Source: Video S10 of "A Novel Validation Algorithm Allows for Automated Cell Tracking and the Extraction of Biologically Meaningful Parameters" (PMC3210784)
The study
The authors develop software that follows unlabelled cells from image to image and checks its own tracks for errors, and use it to measure features of cell cultures such as cell number, cell area and time between divisions.

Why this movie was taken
It is position 6 of 10 chosen by hand in one dish of adult stem cells from rat exocrine pancreas (passage 31, data set C), filmed to compare positions with each other. Cells are untreated and unstained, growing on plastic in medium with 10% serum at 37°C and 5% CO2. Single transmitted-light greyscale panel, 4x objective; no fluorescent marker, so brightness is optical contrast, not a reporter. Whether this is phase contrast or oblique illumination is not stated. The set was filmed over about three days; the movie has 428 frames. The frame interval for this set is not stated (other sets used 10 or 15 min). No clock or scale bar.

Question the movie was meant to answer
How do cell number, cell size and the area covered behave over time at this position, and how does it compare with the other positions?

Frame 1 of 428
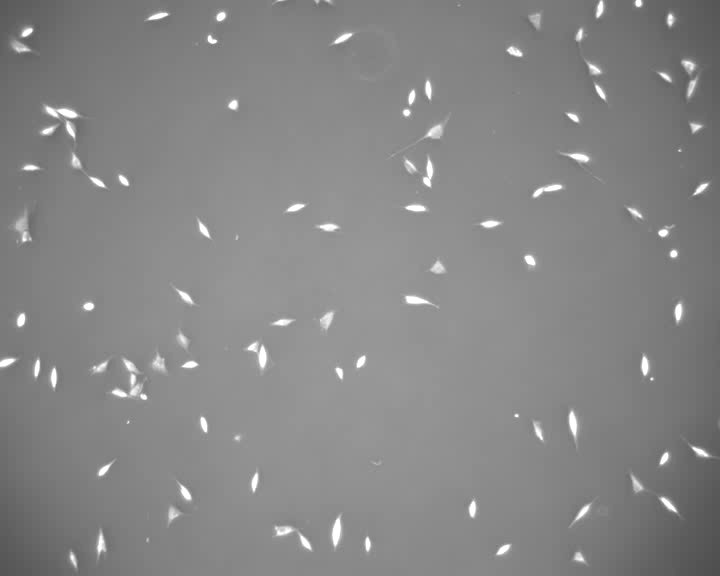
These are adherent, mesenchymal-like stem cells from rat exocrine pancreas, and at the start they form a sparse population with most of the plastic still free. Roughly ninety cells lie singly, in pairs or in small loose groups, so few have neighbours to restrict them. In cells of this type, integrin adhesions grip serum proteins adsorbed to the plastic, actin protrusions and actomyosin contraction drive crawling, and growth factors in the 10% serum keep the cell cycle running.

Most cells are bipolar spindles, narrow and bright because their bodies are thick, which suggests strong polarity with limited spreading. A minority are flat, dim triangles with broad edges, and a few extend processes several cell lengths long, perhaps tails left by migration. The small, round, very bright cells could be in mitosis, weakly attached or dying; one frame cannot separate these. Closely paired cells, such as the two end-to-end spindles, may be recent sisters, or may simply have met.

With no treatment applied, the movie tests how division, loss and migration set cell number here, and whether covered area rises in step with number or cells change size as space fills. Passage 31 shows long expansion in culture, so continued proliferation is likely but not yet shown.

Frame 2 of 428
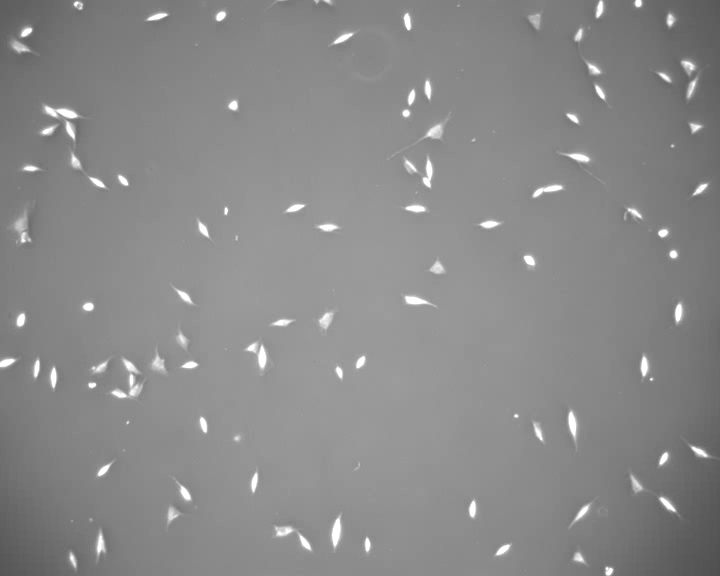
The attached cells hold their positions over this single interval, while a separate loose population moves between them. Spindles, flat triangles and long-tailed cells keep their shape and place to within a small fraction of a cell length, as expected for adhesion-anchored cells crawling slowly. No division is visible.

Several small bright bodies, however, disappear or turn up in open space. The one beside the lower-left cluster is gone and a similar one lies a few cell lengths away, perhaps the same body, and an oval cell appears alone near the upper edge. Crawling cannot cover such distances while neighbours barely move, so these are probably unattached or dying cells and fragments carried by the medium.

This partly resolves the earlier ambiguity: bodies that jump are loose, while the round cells that stay put are probably attached and could still be mitotic or poorly spread. Early cell counts may therefore include passing floaters.

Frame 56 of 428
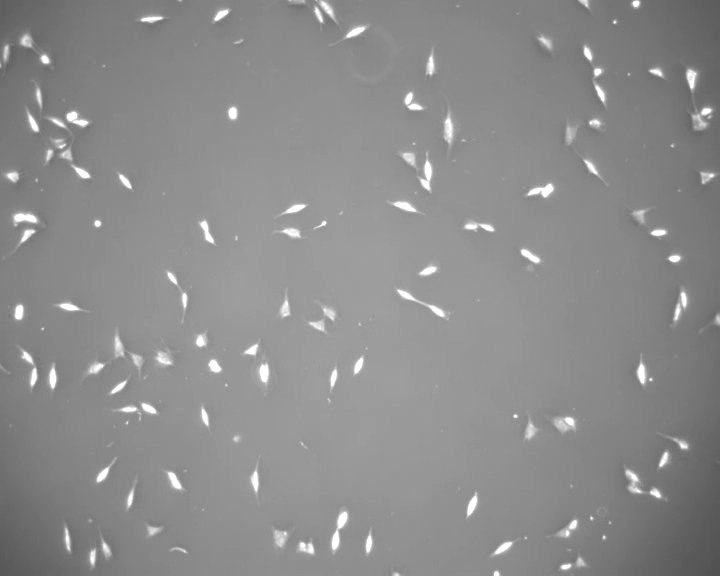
The population has begun to grow by division. At several sites one cell gives two: near the field's centre a single tailed spindle becomes two spindles still joined by a thin strand, perhaps a persisting midbody bridge or a retraction fibre, and comparable pairs replace single cells beside the bottom edge and left of centre. Daughters re-elongate end to end and stay close, so spindle shape is regained soon after cytokinesis. Other cells are dumbbell-shaped, probably in late cytokinesis. If the set spans three days, this interval is about nine hours, and cell number has risen from about ninety to somewhat over a hundred by eye.

The earlier idea that stationary round cells are attached gains support. One at the left spreads into a spindle without dividing. Another near the top extends processes, then rounds up again, probably entering mitosis as adhesions disassemble and the cortex stiffens.

Migration mainly rearranges local groups, leaving much of the plastic free. Growth here therefore shows little sign of space limitation.

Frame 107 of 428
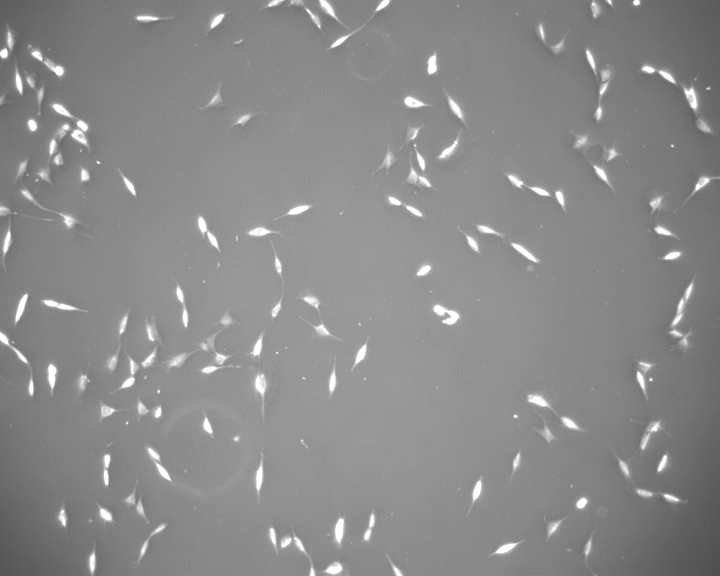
Division is now clearly driving growth, and the daughters fill space locally. The isolated round cell near the upper left splits into two within four frames (about 40 minutes if the set spans three days). Its daughters then flatten into dim, broad-edged cells and move apart, so it was mitotic. Below it, a triangular cell rounds up, divides and becomes two spindles joined by a thin strand. These cells probably dismantle adhesions for mitosis, then rebuild them and respread. Flat and spindle forms therefore look like interchangeable states, not fixed subtypes.

The long-linked central pair stays stretched until about frame 100. One cell then rounds by 102 and has split by 106, while its partner retracts toward it, so mitosis and retraction together make the compact bright group. If the two are sisters, as suggested earlier, the partner may soon follow.

Cell number is now about 155. Small bright fragments appear around the upper-left cluster and may reflect some death, but gains exceed losses. Large areas of plastic remain open because daughters stay near their birthplaces, forming chains and clusters.

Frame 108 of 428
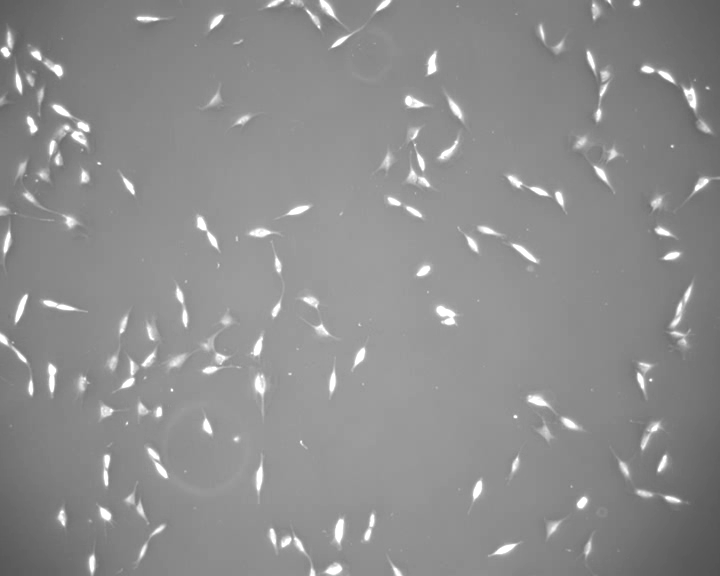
Over this single interval most attached cells barely move, but division and cortical contraction are fast enough to show. In the upper-left group, a compact, rounded cell lengthens and gains a waist between two bright lobes. This fits anaphase elongation followed by furrowing, in which an actomyosin ring pinches the cell at its equator, although full separation is not yet visible. It strengthens the case that at least some round cells that stay put are mitotic.

Near the left edge, the two halves of an upright bright cell are more clearly divided, probably by late cytokinesis.

The rounded central group, in which one cell has just divided and its partner has retracted, changes from a curved, open arrangement to a tighter cluster. Such quick reshaping suggests strong cortical contraction with weak adhesion while the new daughters have not yet respread; the partner may also be entering mitosis.

Several small specks shift or vanish between unmoved cells, as loose debris would. Cell number and covered area are essentially unchanged.

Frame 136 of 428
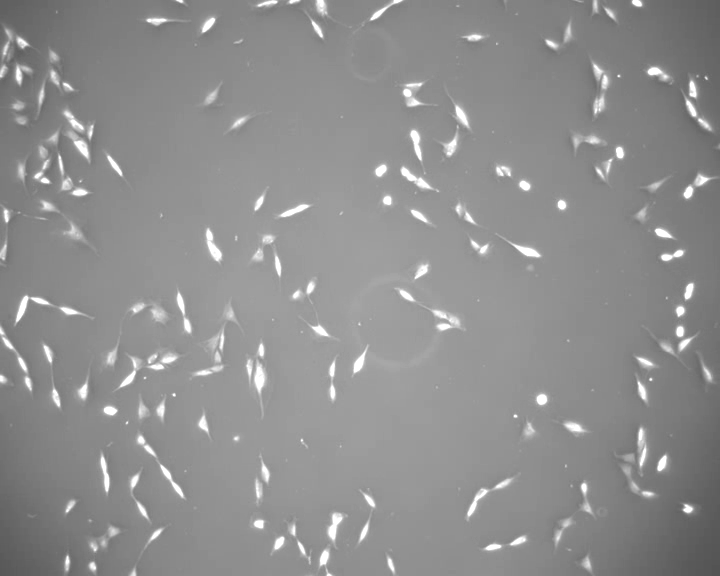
Division now speeds up into a wave of rounding and splitting. Left of centre, a spindle rounds within five frames, shows two lobes by nine and has flattened by fourteen, so one round of mitosis and respreading takes roughly 2.5 hours if the set spans three days. A lower central spindle likewise rounds and then becomes two end-to-end spindles.

The tight central group respreads into a spindle linked by a long process to what look like three compact cells. Four cells now probably stand where two did, so both members of the linked pair seem to have divided within about ten frames of each other.

Rounding also clusters among neighbours: the three-cell chain right of the upper centre is now a two-lobed body and two round cells. Neighbours here are probably close relatives whose cell cycles remain partly in step.

Compaction is not always mitosis, however: a spindle pair at left draws into one bright body, then lengthens to two lobes with no clear gain.

Cell number is about 200, yet many cells are rounded, so covered area, about a seventh of the field, lags behind number, and the central plastic stays open.

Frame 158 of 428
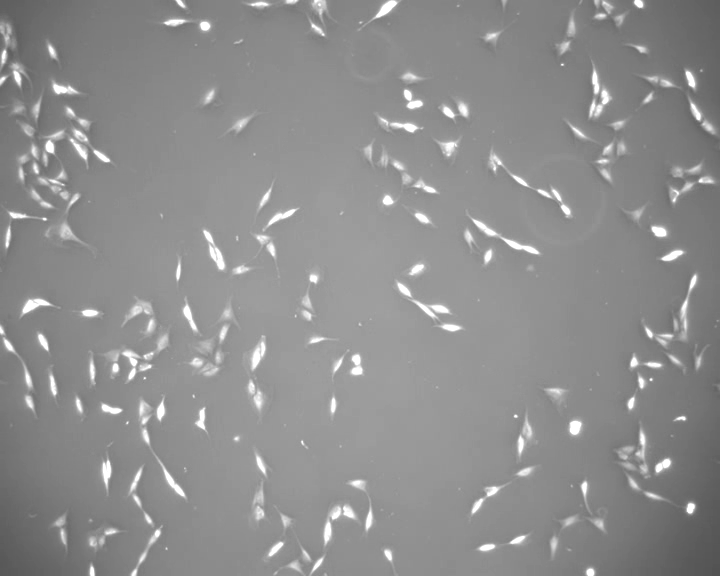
The wave of mitosis continues, while cells that have just divided respread and reclaim area. At lower left, a flat triangular cell rounds within four frames, is dumbbell-shaped by seven and has become two spreading cells by eleven, just under two hours if the set spans three days. Nearby, a broad, dim cell in the arched group also rounds and divides, so flat cells still cycle.

The compact cells right of upper centre stretch into a chain of linked spindles, probably as new adhesions let them protrude and pull apart. The isolated round cell in the lower right-central space divides and its progeny flatten; its spindle neighbour is now round, probably in mitosis.

One cell in the upper-central group stays round throughout, about 3.7 hours, far longer than these divisions; mitotic arrest or poor adhesion could explain it. Two isolated cells at upper left do not divide.

Cell number is about 235. Respreading lets covered area, now about a sixth of the field, roughly keep up with number, although relatives stay clustered and much central plastic remains free.

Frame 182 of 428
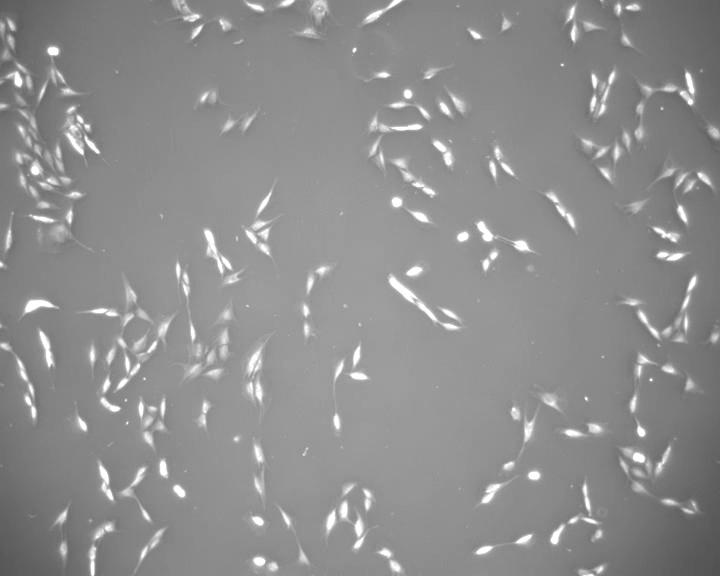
Division continues across the field, and new daughters quickly re-adhere and spread. The two isolated cells at upper left, undivided at the last note, now both divide: the lower rounds within four frames, separates by eight and is flat again by twelve, and the upper follows about twelve frames later. They are probably the sisters born earlier from the lone round cell there. Since they have no close neighbours, this roughly two-hour lag (if the set spans three days) supports inherited cycle timing over a local cue.

The round cell flagged as mitotic in the lower right-central space indeed splits into two spindles. A flat triangular cell in the upper-central group and a cell in the arched group also round and divide.

Rounding does not always mean mitosis. The long-rounded upper-central cell respreads as a spindle from about frame 164 without dividing, then rounds again at 182, so it was weakly spread and not arrested in mitosis. A bright oval cell above it stays compact throughout.

The broad cell below the crowded left cluster stays spread without dividing, perhaps slow-cycling or arrested.

Number is about 275. The left cluster grows denser while the central plastic stays open, so dispersal lags behind proliferation.

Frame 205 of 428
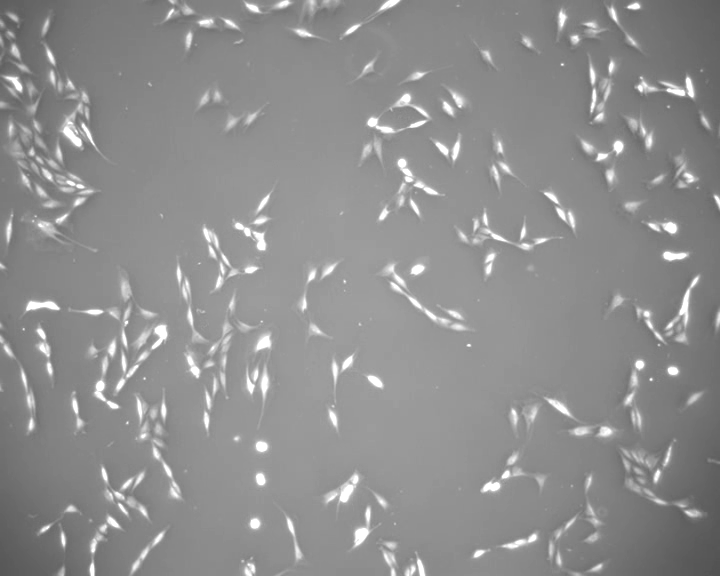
Division continues, and the clearest evidence yet for shared cycle timing comes from paired cells. At lower right, the two ends of a linked pair are both round within three frames, then lengthen into a chain with apparently more cells. Left of the central gap, two end-to-end spindles stay stretched until the last four frames, then round together just above a third round cell. Inherited timing among sisters probably explains this, although local signals could also align close neighbours, and these last three have not yet divided.

In the flat patch left of centre, cells instead round in sequence, and narrower, roughly parallel spindles replace the broad sheet. Halved cell volume and crowding probably favour this shape, so area should rise less than number here.

The four flat cells at upper left do not round, consistent with recent division. The broad cell below the left cluster becomes stretched without visible rounding, so it is not static, though neighbours overlap it. The upper-central cell that had rounded again divides by frame 188, so its long rounded phase was not permanent arrest. Number is about 320; the central plastic remains open.

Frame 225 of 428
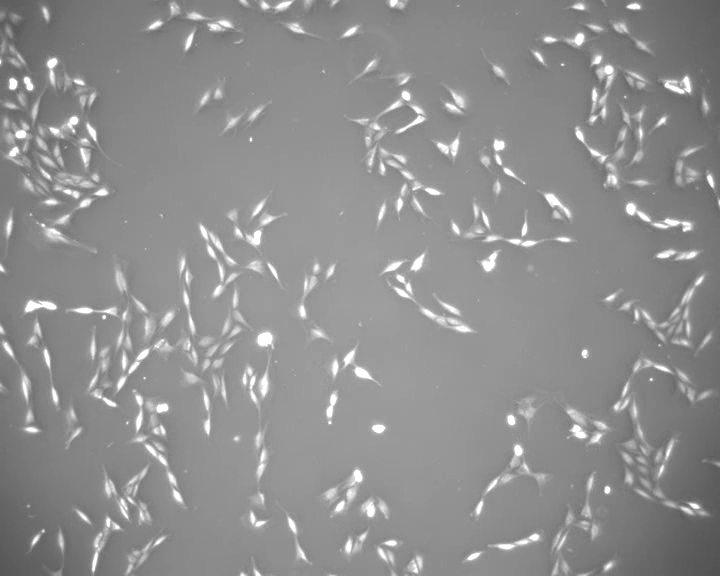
Division continues at a high rate, and crowding does not visibly stop it: in the dense left cluster, six or so cells are now round or paired, most having rounded within the last ten frames. The three stacked round cells left of the central gap begin to lengthen within three frames and end as a chain of spindles linked to the group above. With more bodies than before, they probably did divide, as anticipated.

At lower right, a flat triangular cell is still spread at frame 215, round three frames later and two spindles by 225, at most 1.7 hours if the set spans three days. Nearby, round cells divide and their progeny bridge former gaps into an arch, so daughter spreading starts to join separate groups.

One upper-central cell again appears round throughout while its neighbour divides and respreads, favouring arrest or weak spreading over normal mitosis. The four upper-left cells remain undivided, plausibly still in interphase. A bright oval body newly seen in the central gap is probably a floater.

Number is about 400, and cells now cover about a quarter of the field, with much central plastic still free.

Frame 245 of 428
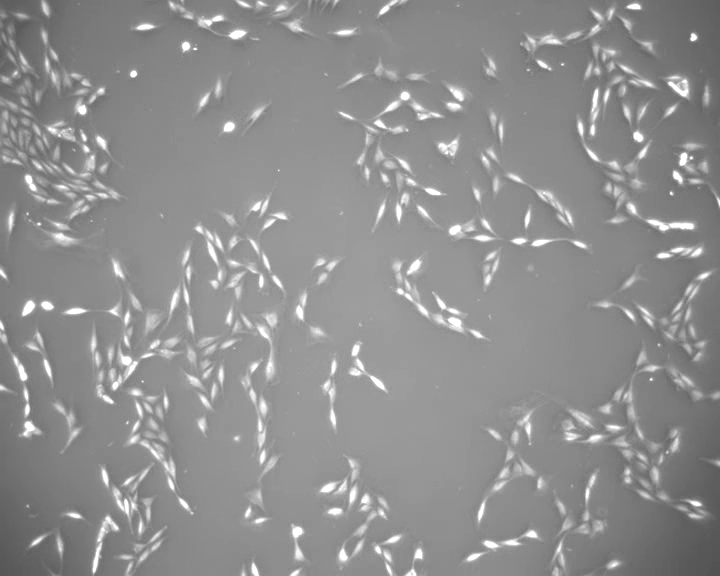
Division has turned the left cluster into a dense sheet of narrow, roughly parallel spindles. Several cells round along its lower margin by frame 232; by 238 most are spreading again and the cluster's lower tip is pushing outward. Mutual alignment and crowding probably limit each cell's footprint, yet a few cells still round there, so contact has not stopped division.

One of the four isolated upper-left cells rounds within the last three frames, in the pair below, whose presumed mother divided first. If it now divides, its cycle is about 80 frames, or 13–14 hours if the set spans three days; its sister remains spread.

Other daughters respread and join neighbouring groups at lower right. At far left, however, a compact two-lobed body separates into two bright cells that stay rounded for at least seven frames, suggesting weak adhesion. The upper-central round cell also persists, whereas the central-gap body has gone, supporting a floater. Number is about 475, with much central plastic still free.

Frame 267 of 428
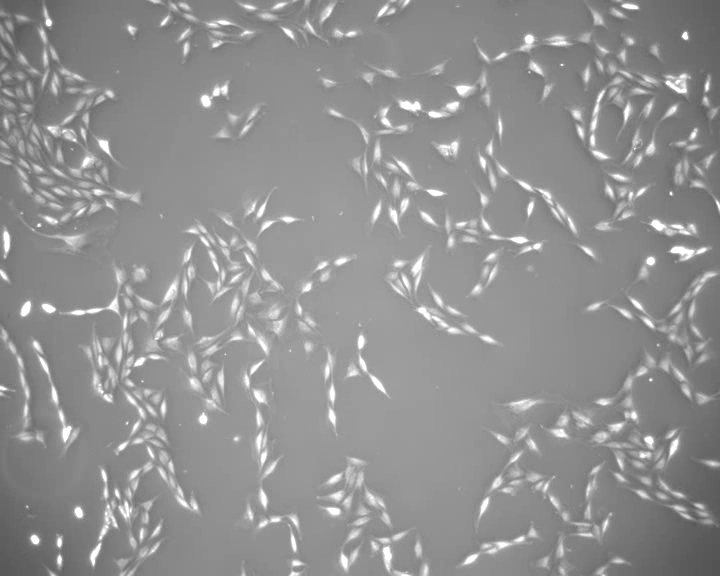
Division now carries the four isolated upper-left cells into another generation and confirms last note's prediction. In the lower pair, the rounded cell splits by frame 250, and its sister is round at 252 and appears divided by about 260. The upper pair rounds later, one by 263 and both compact or dividing by 267. The order seen in their mothers therefore repeats, with roughly the same lag and a cycle of about 85 to 95 frames, strengthening the case for inherited cycle timing.

Left of centre, a broad, dim cell rounds and yields daughters that merge into the dense network. Above it, a spindle rounds by 260, is two-lobed by 263 and is flat by 267.

Around the long-lived upper-central round cell, the neighbour on one side rounds and divides by 260 and the one on the other by about 268. The round cell is pushed aside but apparently stays round, so it looks weakly attached and non-cycling. The far-left compact pair still fails to spread.

Protruding cells now link the upper-central and upper-right groups. Number is about 540, yet central plastic remains open.

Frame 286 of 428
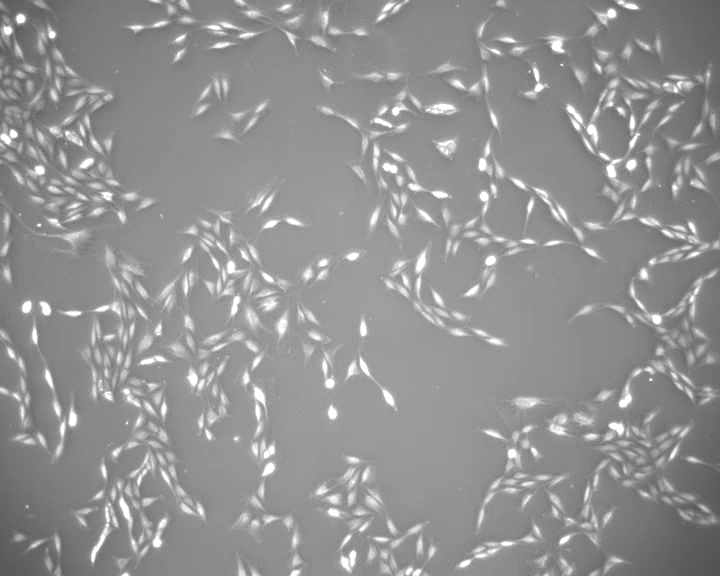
Division stays frequent and now catches many dense-cluster cells at once: at the far left, six or so round, bright cells stand among packed spindles, so neighbour contact still does not prevent probable mitotic entry. At upper left, the later pair completes division, its progeny already flat by frame 270. A junction cell right of centre is round at 270, two-lobed by 273 and spindle-shaped by 277, about an hour if the set spans three days.

At right, compact cells elongate and join into a continuous curved chain. Daughters probably regain adhesion and pull out along neighbours, so growth links groups before filling gaps. At the lower edge of the central gap, two end-to-end cells round together within the last three frames, fitting shared timing.

Two exceptions persist: the far-left compact pair remains rounded, now far longer than a normal mitosis, and the broad cell beneath the left cluster stays flat, favouring arrest or slow cycling. Number is about 630, and cells cover nearly two fifths of the field, while the central plastic remains largely open.

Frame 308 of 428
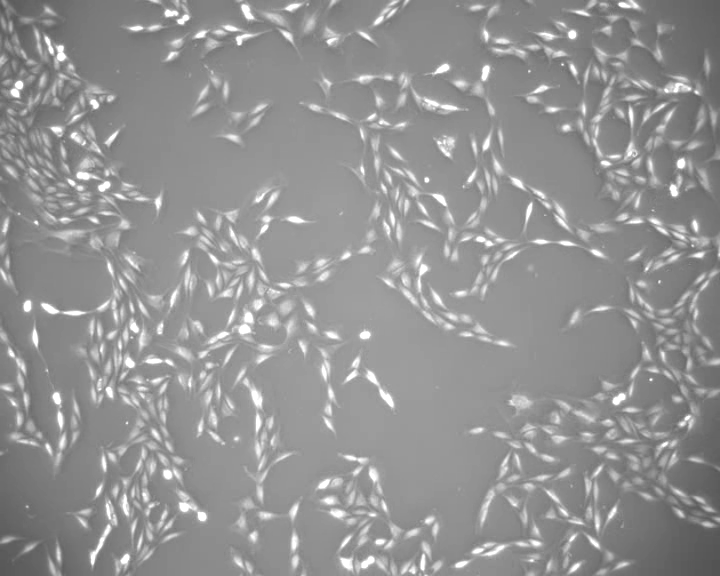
Division remains fast, and cells again enter mitosis in local bursts. Left of the central gap, one broad cell has become a large bright body by frame 297; by 304 it and nearby cells have given about five round bodies, and by 308 several have respread. The two end-to-end cells at the gap's lower edge divide and form a spindle chain by 293. Beside them, two cells of a small group round almost together at 294–295: one splits by 299, the other lengthens and probably divides end to end. Their upper neighbour rounds only at 308, so synchrony is loose.

One of the far-left compact pair now elongates into the adjacent chain, which favours delayed adhesion over permanent arrest; its partner stays round. The long-rounded upper-central cell disappears within one frame, at 295, most likely by detaching. The upper-left group stays spread, as expected in interphase.

Above the lower-right cluster, a broad flat cell shrinks to a ragged, granular body without dividing, probably by retraction or degeneration. Such losses look rare beside gains: number is about 740. The left cluster has reached the network below it, yet the central plastic remains open.

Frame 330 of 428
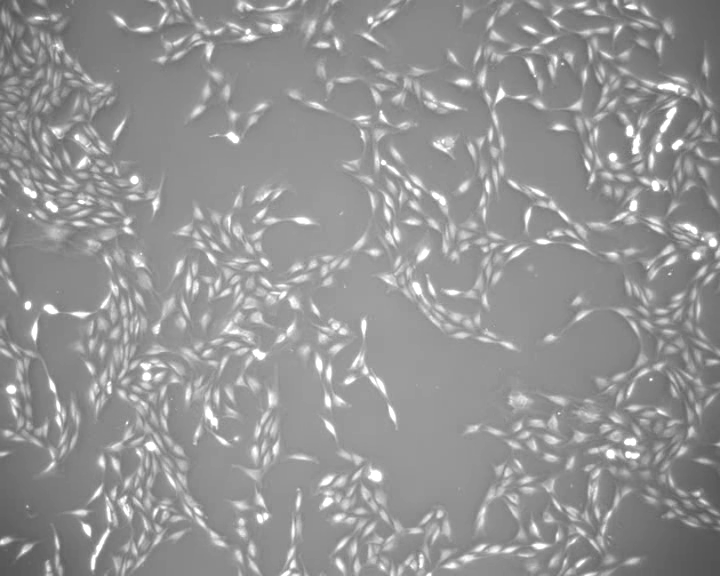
Division keeps the population rising and strikes in tight local bursts. In the upper-right ring, eight or so neighbours round within about two frames, at 328–329, and several are already elongating or two-lobed at 330, so they are in mitosis together; they may be relatives still in step, though a shared local signal is possible.

At upper left, one of the lower cells rounds by 330, about 80 frames after its probable mother divided. That is no longer than the earlier 85–95-frame cycle, so division here shows no obvious slowing.

In the network left of centre, a cell round at 315 is two by 319 and its daughters have spread by 323.

Growth also probes free plastic. The lone round cell at the central gap lengthens by 312 into the chain below, and the tip cell of the right-hand arc rounds at 319, after which the arc extends into the gap, probably led by a daughter.

The ragged, granular cell remains in place and the far-left compact cell stays round. Number is about 880, and cells cover about half the field, yet central plastic remains open.

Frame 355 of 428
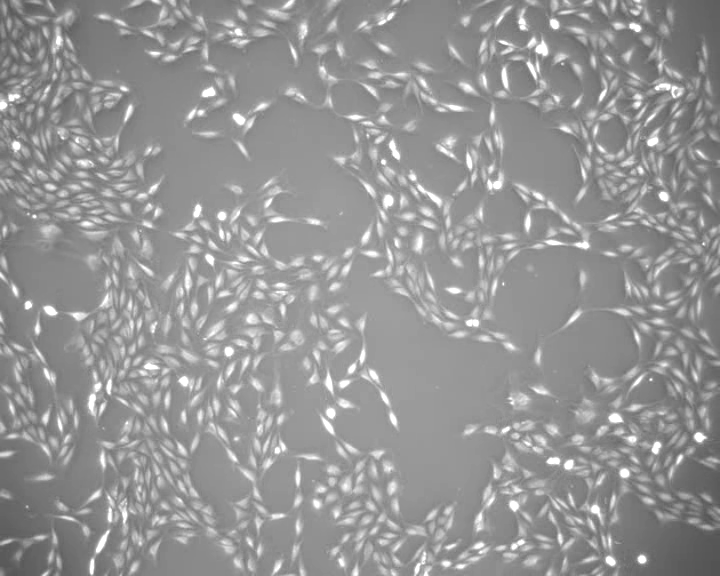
Division continues in local bursts, and it packs existing groups more than it opens new territory. The upper-right burst resolves within four frames into packed spindles, so the bright bodies were cells finishing mitosis. Just below, a second burst of about six round bodies at frame 351 has respread as small, crowded cells by 355.

At upper left, the later-dividing pair's four descendants all round between 346 and 354, about 80 frames after that pair divided, which argues against crowding-linked slowing in this sparse group. In the earlier-dividing branch, however, one cell rounds only at 354, some 24 frames after its probable sister and 104 after their birth, so relatives are drifting out of step.

Several holes in the upper-right network are now rounded and lined by curved cells, probably because contractile chains pull taut around them. A spindle in the right-hand gap attaches to the arc and stretches inward, and the larger central gap narrows only slowly.

The ragged cell persists, and both far-left compact cells remain bright and poorly spread. Number is about 1,000 and covered area has reached about 60% of the field, the two rising almost in proportion over this interval.

